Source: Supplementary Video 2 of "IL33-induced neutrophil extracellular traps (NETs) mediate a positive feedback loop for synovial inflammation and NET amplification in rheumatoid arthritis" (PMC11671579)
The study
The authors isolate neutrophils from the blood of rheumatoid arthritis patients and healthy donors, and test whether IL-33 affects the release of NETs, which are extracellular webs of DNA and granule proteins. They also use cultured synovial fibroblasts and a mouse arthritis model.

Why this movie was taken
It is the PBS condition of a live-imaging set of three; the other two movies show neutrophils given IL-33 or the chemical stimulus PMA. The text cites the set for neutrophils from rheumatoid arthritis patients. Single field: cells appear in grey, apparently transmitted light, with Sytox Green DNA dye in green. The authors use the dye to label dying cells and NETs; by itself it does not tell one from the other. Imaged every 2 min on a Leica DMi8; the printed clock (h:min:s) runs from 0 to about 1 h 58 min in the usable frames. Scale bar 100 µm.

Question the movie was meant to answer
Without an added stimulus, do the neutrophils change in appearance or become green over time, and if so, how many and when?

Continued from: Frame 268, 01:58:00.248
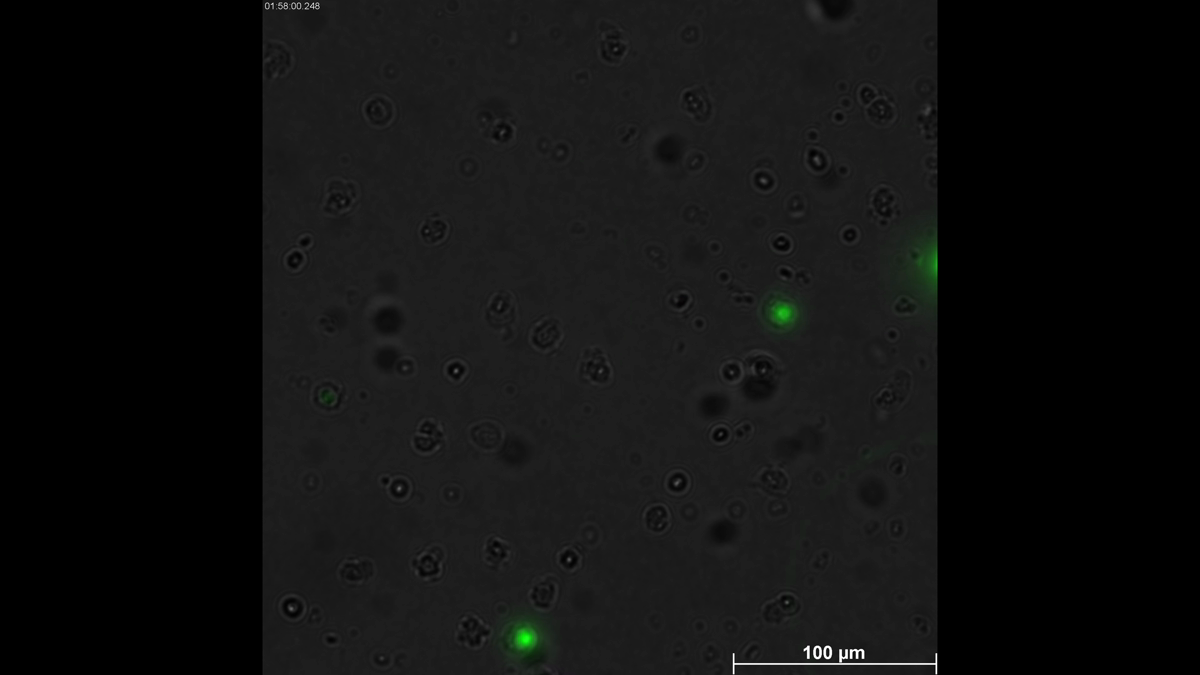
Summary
Human blood neutrophils adhere, spread and remodel their edges through actin protrusion and actomyosin contraction while an intact membrane excludes Sytox Green. Signal appears only when dye reaches DNA, whether the membrane fails or chromatin is released. In PBS, about two dozen in-focus neutrophils were attached at 0 min, and most changed shape throughout, usually moving little. One crawled with a trailing tail at 26–28 min, and at least one disc-like cell retracted by 22 min, so spreading was reversible.

One neutrophil stained faintly at 10 min and clearly at 12 min; its DNA stayed compact to 118 min. A second cell, large and round, stained faintly from 80 min, clearly by 102 min, and was still brightening at 118 min. A third, near the left edge, stained very faintly from about 110 min and more clearly at 116–118 min. No web was visible around any of them. A fixed source at the right edge was absent at 28 min and present from 42 min. Large transient rings and discs left the neutrophils beneath unstained, so they were probably defocused dead cells or DNA drifting above the dish.

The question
Yes, the neutrophils changed in appearance, but few stained. Almost all kept reshaping, although some apparent rounding and darkening between 20 and 58 min reflects focus. Three in-focus cells gained lasting Sytox signal, starting at 10, 80 and about 110 min; the third was still weak at the end. That is roughly one in ten of those visible. The edge source is not counted because its cell was never seen. For comparison, another live-imaging study scored about 4% of unstimulated neutrophils as dye-positive at 3 h (PMC5423591), but three cells are too few to call this different.

The movie answers how many and when fairly clearly for this field; the frames at 12, 88, 112 and 118 min show it. It answers only partly how the cells died: compact or confined DNA favours membrane failure, but dye alone cannot exclude early NETosis. One field also cannot establish a donor's baseline or any IL-33 effect.

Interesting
First, dye entry differed: the first cell brightened within minutes around compact DNA, whereas the second brightened over at least 38 min, its stained core staying about 8 µm wide. This could mean different death routes or leak sizes. I am fairly sure of the timing, unsure of the cause. Faster imaging with a live nuclear dye, a membrane marker and citrullinated histone staining would test it.

Second, the later two cells stopped reshaping before they stained: the second by 76 min, a few minutes ahead of its dye, and the third, active to 88 min, by 102 min. The first was still changing shape until it leaked. Early loss of actin dynamics is known in NETosis (PMC7502743), but apoptosis or light stress could also quiet a cell; confidence is moderate. A live actin probe, annexin V, caspase and PAD4 inhibitors and unilluminated fields would help. The third cell is probably the one that settled at 4 min, so it had adhered and moved for well over an hour.

Third, a small round body, probably a red cell, settles against a neutrophil at upper right by 2 min and remains beside it to 118 min while the neutrophil reshapes. Stable adhesion is possible, but so is chance contact; confidence is low. Red-cell labelling, integrin blockade and red-cell-depleted preparations could separate these.

